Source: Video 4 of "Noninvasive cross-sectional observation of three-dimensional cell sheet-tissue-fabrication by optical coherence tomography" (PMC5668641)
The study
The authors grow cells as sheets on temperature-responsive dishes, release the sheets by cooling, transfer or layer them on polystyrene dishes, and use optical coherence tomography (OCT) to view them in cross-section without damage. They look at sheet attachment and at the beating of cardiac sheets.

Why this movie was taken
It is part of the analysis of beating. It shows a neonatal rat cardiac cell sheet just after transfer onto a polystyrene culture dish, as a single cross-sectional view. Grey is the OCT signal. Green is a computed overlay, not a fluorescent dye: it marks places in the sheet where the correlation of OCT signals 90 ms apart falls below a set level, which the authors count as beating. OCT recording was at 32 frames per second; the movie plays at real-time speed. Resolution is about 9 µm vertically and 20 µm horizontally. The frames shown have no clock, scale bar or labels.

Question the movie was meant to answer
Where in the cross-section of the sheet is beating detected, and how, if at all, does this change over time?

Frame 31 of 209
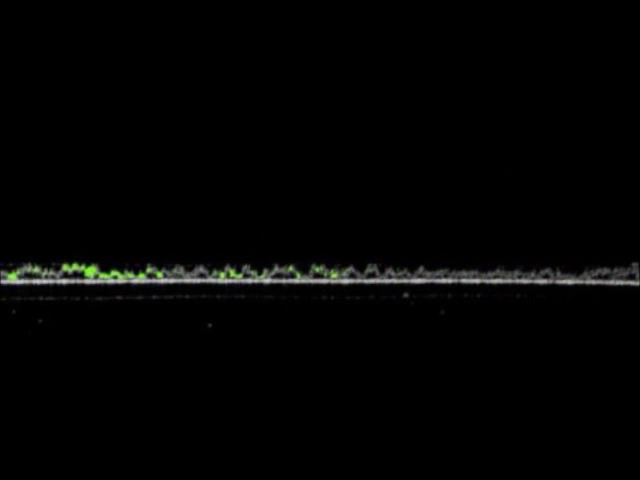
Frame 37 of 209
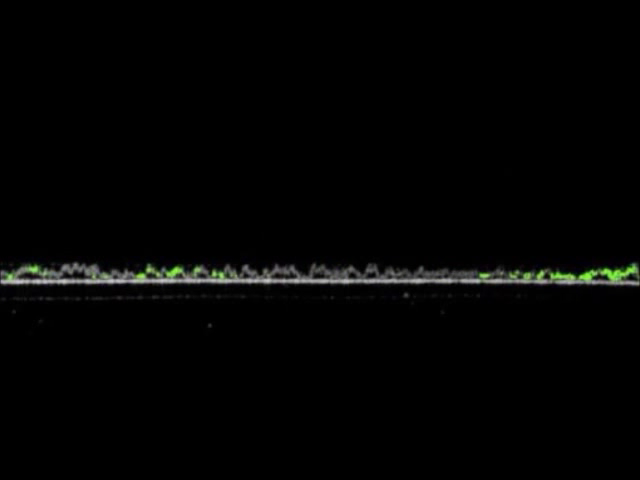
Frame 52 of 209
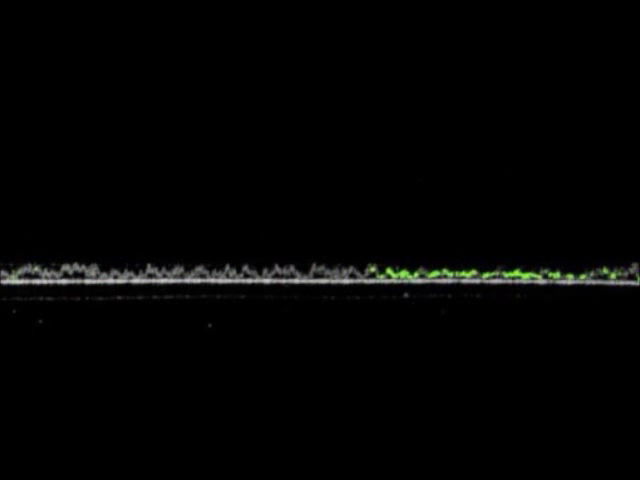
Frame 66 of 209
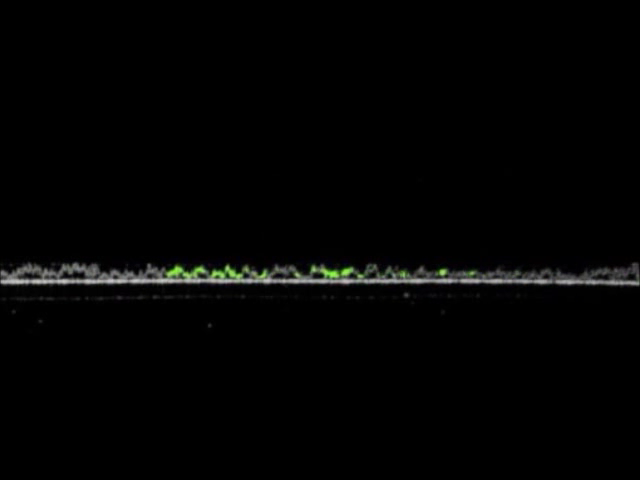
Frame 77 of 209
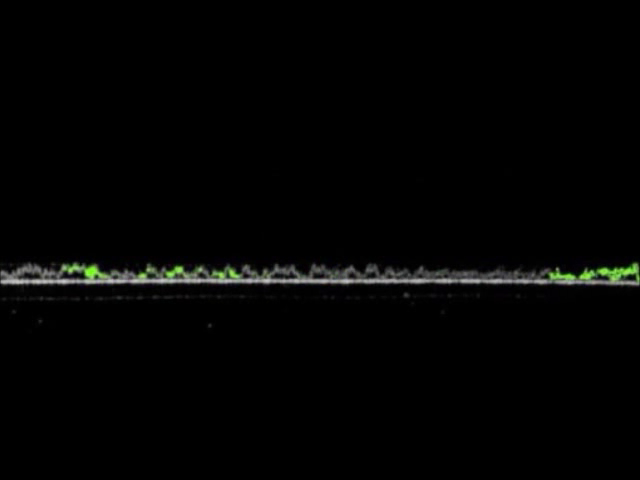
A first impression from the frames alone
The far end alternates between strong, abrupt beats and weak, ordered beats while the tissue upstream does not. In the frames, beats 1, 3 and 5 engage this end broadly and within a frame or two (31-36, 113-115, 193-197). Beats 2 and 4 enter from the inner side, pass outward as a shrinking patch and mark much less tissue (77-84, 154-166). Strong arrivals are about 80-82 frames apart, twice the beat interval. Upstream, each front reaches the deep ridges a similar 31-34 frames after onset and recruits the same ridges. The period doubling therefore looks local to one end and not sheet-wide. Known: cardiac tissue can alternate when calcium cycling or electrical recovery is incomplete at a given rate. Inference: the terminal tissue may be near that limit. Other explanations are a 2:1 input from outside the section or alternating passive pull. Only five beats are classified.

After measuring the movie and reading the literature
One end of heart sheet alternates beat by beat
In one sheet of beating rat heart cells, the last 1 to 2 mm moved strongly and almost all at once on three of five waves, and on the two waves between, motion crept in late and faded toward the edge, while the rest of the imaged sheet showed no such alternation.

No cause can be tested here: there is no voltage, calcium, pacing, second plane or long record. What follows is one sheet, one plane and five classifiable beats.

A wave of contraction crosses this rat cardiac sheet from right to left about every 41 frames. The first reader said the left end alternates between strong and weak beats. It does, on 5 of 5 beats. In the outermost tissue the marked area runs 1069, 12, 960, 0, and the grey image without the marker gives the same order: 118, 26, 121, 26, with a strong fifth beat. From x=100 rightwards the ratio of strong to weak stays within 0.87-1.10. Water and the lower reflection do not alternate.

Timing alternates too. On 3 of 3 strong beats the left 2 mm starts moving within about half a frame. On 2 of 2 weak beats the front needs about 14 frames per 88 pixels. Upstream delays do not alternate. The weak beat is not silent, however. At x 36-60 it keeps most of its strong size, and it remains detectable, late and small, near the edge. So it fades; a complete block is not shown.

The first reader's lead, tissue near its recovery limit, is weakened: strong motion comes about 30 frames after weak motion and weak about 51 after strong, where simple alternans would give the reverse. I favour, at 45%, two inputs: a broadside or out-of-plane front on alternate waves, and a slowing in-plane front alone on the others. Against me, the right end also starts nearly together on 4 of 4 beats (1.8-2.8 frames per 88 pixels), so simultaneity alone does not prove a second front, and none is seen arriving. A single front with alternating conduction (25%), contractile alternans (13%) and a slow local pacemaker (10%) stay open. Passive pull by the adjacent patch is unlikely, since it moves equally on both kinds of beat, though the shifts are subpixel.

It does not repeat in the one movie where it could be tested: Video 5, another preparation, has none over 27 beats.

The paper reports only transmission, and Fig. 4, its only figure of this experiment, does not reveal the alternation. The nearest known results are simulated every-second-wave block, alternans islands in paced rat monolayers, and the same group's note that beats pass between layers 'occasionally, but not always'. What is left as new is an unpaced, dye-free case in which arrival and strength alternate at one end only.

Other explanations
1. One in-plane front, conducting normally on odd waves and slowing or blocking on even ones: about 25%. For: slowing and fading on 2 of 2 weak beats. Against: strong-beat apparent delay is some 8-20 times shorter than in mid-sheet. Needs a second plane.
2. Calcium or contractile alternans with activation every wave (the first reader's lead): about 13%. For: weak motion is graded, not absent. Against: timing alternates too, and strong follows the shorter local interval. Needs voltage and calcium.
3. Slow pacemaker at or beyond the left end near half the wave rate, perhaps locked: about 10%. For: strong events are 81.0 and 81.1 frames apart while the x=340 wave's two-cycle intervals are 83.6 and 78.8. Against: lag behind the wave at x 140-204 stays within 4.9-6.3 frames (3 of 3 strong beats). It overlaps with the best explanation. Needs a longer record.
4. Passive pull: about 5%. In-plane neighbours (x 60-85) shift equally on strong (0.34-0.58 px) and weak (0.32-0.56 px) beats; these are subpixel and noisy. Out-of-plane pull is untested.
5. Overlay or display artefact: under 2%; the grey signal alone shows the effect.

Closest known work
Nearest by phenomenon: PMC4935945 (opened), simulations in which every second wave is blocked at a heterogeneity. Same: local 1-in-2 pattern; differs: theory, fast waves, full block.
Nearest by method: PMC5343287 (opened), same group and OCT rule in human iPS cardiac sheets; beats passed from lower to upper layers 'occasionally, but not always'. Differs: between layers, no regular 1-in-2 order in the passages read.
PMC4829862 (opened): neonatal rat monolayers with low connexin43 and myofibroblasts; islands of opposite-phase action potential duration alternans. Differs: paced, duration rather than arrival.
PMC11458432 (opened): discordant calcium alternans and front slowing leading to block in paced cultures.
PMC4452796 (not opened, abstract only): spontaneous activity and reentry in neonatal rat monolayers.
Left as new: an unpaced, dye-free example in one transferred sheet where the end alternates in arrival pattern as well as strength.

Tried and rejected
Overlay threshold: rejected. Whole-field shake: rejected by water and lower reflection. Sheet-wide alternans: not seen from x=100 rightwards. My own earlier claim that the edge falls silent on weak beats: withdrawn, since late weak motion exceeds most rest values. My earlier reading of frames 1-9 as a weak beat 0: withdrawn, as the tail at x 8-30 (2.06) is lower than at the phases compared after either beat type. Near-simultaneity as proof of a second front: weakened, since the right end also starts nearly together. Rigid patch motion: subpixel and noisy; first attempt failed on a software argument. A moving bright streak at x 330-350, frames 115-137, disturbs one upstream grey value. Reentry around the sheet: one plane cannot test it. Video 3 frame differences: aliased by repeated frames. Positive control: the same overlay measure sees every upstream beat and 27 beats in Video 5.

